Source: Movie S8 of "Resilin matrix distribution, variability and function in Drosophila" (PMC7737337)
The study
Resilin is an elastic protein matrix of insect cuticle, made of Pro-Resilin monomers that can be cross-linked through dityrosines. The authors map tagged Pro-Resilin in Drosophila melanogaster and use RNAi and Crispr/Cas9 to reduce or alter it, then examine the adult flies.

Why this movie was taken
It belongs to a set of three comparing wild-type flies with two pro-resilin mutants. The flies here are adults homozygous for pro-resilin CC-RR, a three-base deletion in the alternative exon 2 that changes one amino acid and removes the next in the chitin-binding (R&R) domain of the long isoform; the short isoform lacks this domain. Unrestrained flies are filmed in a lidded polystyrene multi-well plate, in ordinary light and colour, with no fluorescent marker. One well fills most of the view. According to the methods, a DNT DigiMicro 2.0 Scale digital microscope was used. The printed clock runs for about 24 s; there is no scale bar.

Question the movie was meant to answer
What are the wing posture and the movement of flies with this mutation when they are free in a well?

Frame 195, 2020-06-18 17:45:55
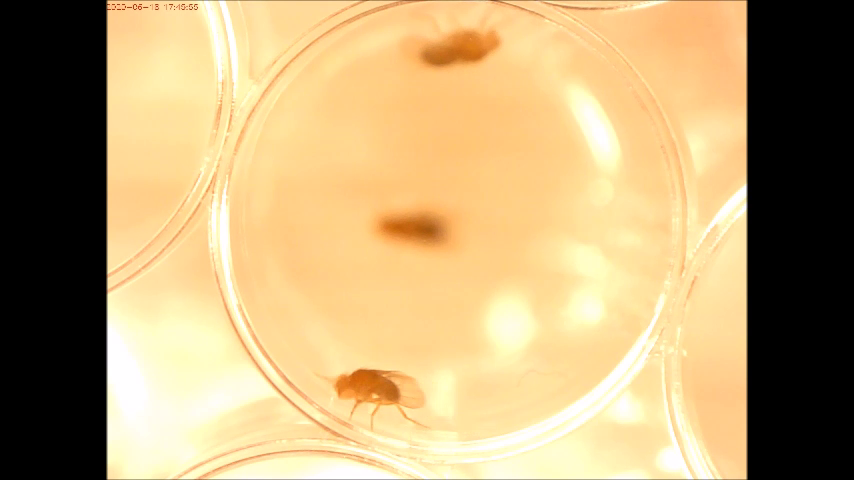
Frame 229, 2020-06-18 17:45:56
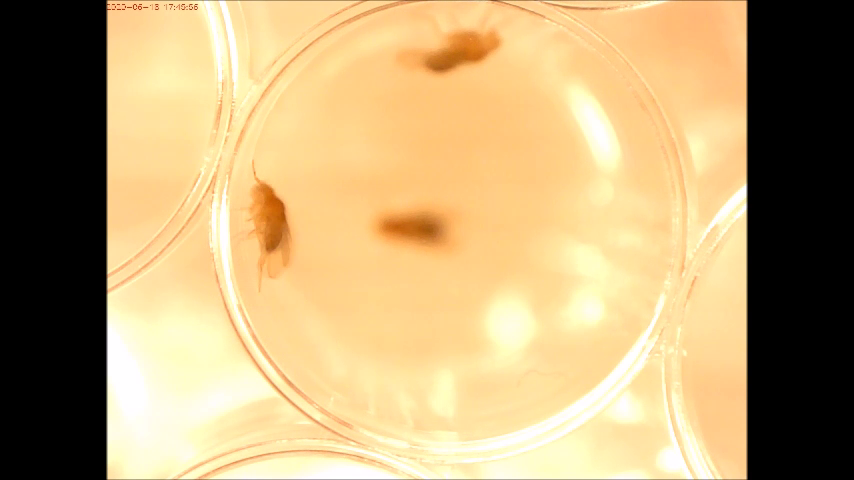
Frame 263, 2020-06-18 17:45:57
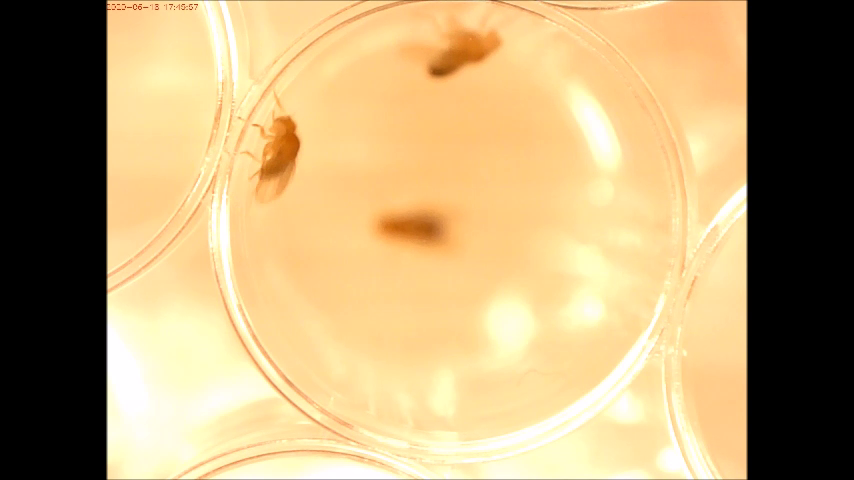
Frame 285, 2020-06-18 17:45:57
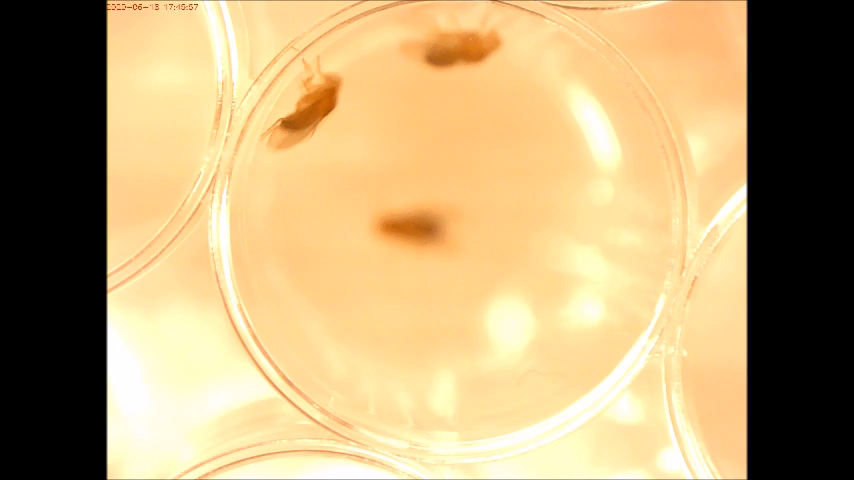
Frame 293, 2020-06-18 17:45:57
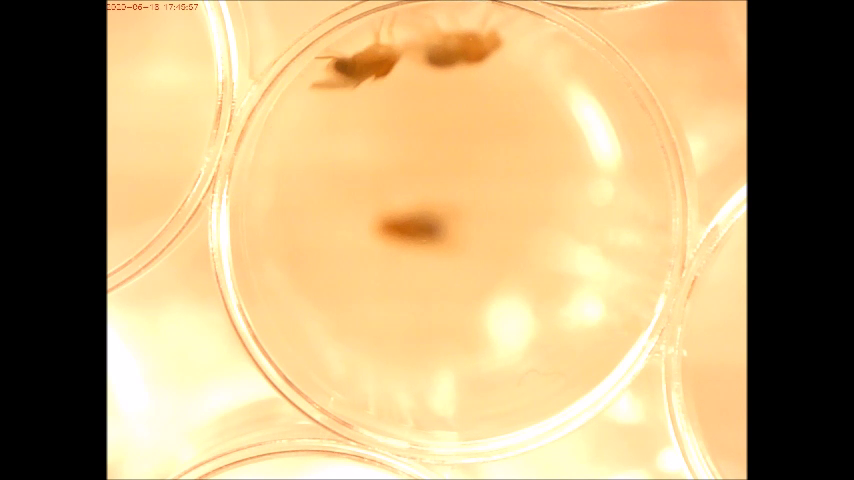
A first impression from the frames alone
Same fly, same place, similar profile: the wing hangs toward the leg side on lap one and lies along the back on lap two. Seen: on both laps the fly passes the same stretch of wall in side view, head first in the same direction, with legs reaching wallward. Around frames 194-219 a broad blade slopes behind the abdomen toward the leg side. Around 661-679 the broad blade lies opposite the legs, close to the back. Inference: either the wing's rest position can change within seconds, so the hinge is loose or adjustable and not fixed in a wrong position, or modest body roll hides one wing and shows the other. The notes treat these views separately, but together they form a natural within-fly comparison. A slack hinge whose wing settles differently after each disturbance would be a different defect from a fixed wrong angle.

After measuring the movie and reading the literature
Apparent wing shift mostly reflects changing view
A mutant fly's wing seems to hang lower on its first lap of the well than on its second, but the two views came from different places along the wall, and where place and body direction match the difference shrinks to a few degrees that one camera cannot explain.

The tests that would decide this are missing: body roll was not measured and no wild-type side profile was found. What follows concerns one fly on two laps.

A fly walking round the inside of a well keeps turning relative to a camera above it, so its clear wings can appear above, behind or below the abdomen without moving at the hinge. The first reader saw the wing toward the legs on lap one and along the back on lap two, at the same place, and proposed a loose hinge or, alternatively, roll.

Both appearances are there, but not at the same place. Frames 195-217 lie at 120-154 deg round the wall and frames 661-679 at 48-84 deg. Viewed side by side at matched places, lap one's 169 and 173 show the blade on the back side, like lap two's 661 and 669, and lap two's 683-695 show it sloping down behind the abdomen, like lap one's 181-191. This is by eye; the tip-angle measure does not register that change within lap one.

Matching narrows the difference but does not remove it. With place matched, the tip was nearer the back on lap two in 13 of 15 pairs, by 4.0 deg on average. With yaw matched too, it was so in 9 of 10 pairs, by 2.5 +/- 0.8 deg, and no pair reached 10 deg. The blade midline gave a weaker shift, 6 of 10 pairs, -0.6 +/- 0.6 px. Image-to-image jitter is 2.4-2.8 deg. Rotating the segmented blade by 10 deg changed the measure by about 8-11 deg, so an in-plane swing of that size would have been seen at matched yaw.

The laps differ most in the last part of the arc, by about 14 deg, but there the body points +25 deg to the wall on lap one and -12 deg on lap two, where the fly turns end-on. The widely parted wings of 211-221 have no matching view on lap two.

The fly is most likely the same individual. None of five other movies gave a comparable pair of passes in the frames sampled. The source paper already reports the lateral wing posture here and, in an RNAi male, its appearance within minutes. Fig. 7 has no CC-RR panel.

So the striking contrast is mainly a comparison of different views. A small residual of 2-3 deg could be roll, active adjustment or a slack hinge. Two synchronised orthogonal cameras on mutant and wild-type flies would decide.

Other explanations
1. Loose hinge whose wing settles differently: about 8%. For: the same-signed residual of 2.5 deg (9 of 10 pairs); S4 shows posture can change within one fly. Against: small size, weak in the midline measure (-0.6 +/- 0.6 px), roll unmeasured, no disturbance linked to it.
2. Active adjustment of a working hinge by the fly: about 8%, same residual for and same points against; this movie cannot separate it from rival 1.
3. Swap of flies at the overlap near 303-315: about 2% (a check against).
4. Segmentation bias from glare or abdomen bend: about 2% as the whole account; it may contribute to the residual.

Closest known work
PMC7737337 (source, opened): nearest. Same mutant posture, and in S4 a posture change within one RNAi fly over minutes; differs in genotype, time scale and direction (normal to held-down).
PMC9539844 (D. suzukii, passages opened): same gene, hdw in lateral and dorsal stills; no within-fly change in the passages read.
PMC10183093 (tilt) and PMC3669132 (outstretched): openings seen in search only, other genes.
What would be left as new is only a few degrees of seconds-scale change in one CC-RR fly, which is not established.

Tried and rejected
Same-place comparison by eye; tip angle; edges and midline; matching on place and yaw, which reduced but did not remove the lap difference; computed rotation as sensitivity check; identity check. Looked for wild-type side profiles in S7 and S5 and for repeat passes in S9, S4 and S6: none usable. Four searches found no report of lap-scale change. Not run: roll estimate from eyes or leg bases, for lack of a reliable landmark at this resolution. My earlier statement of no consistent midline offset was too strong and is corrected here.

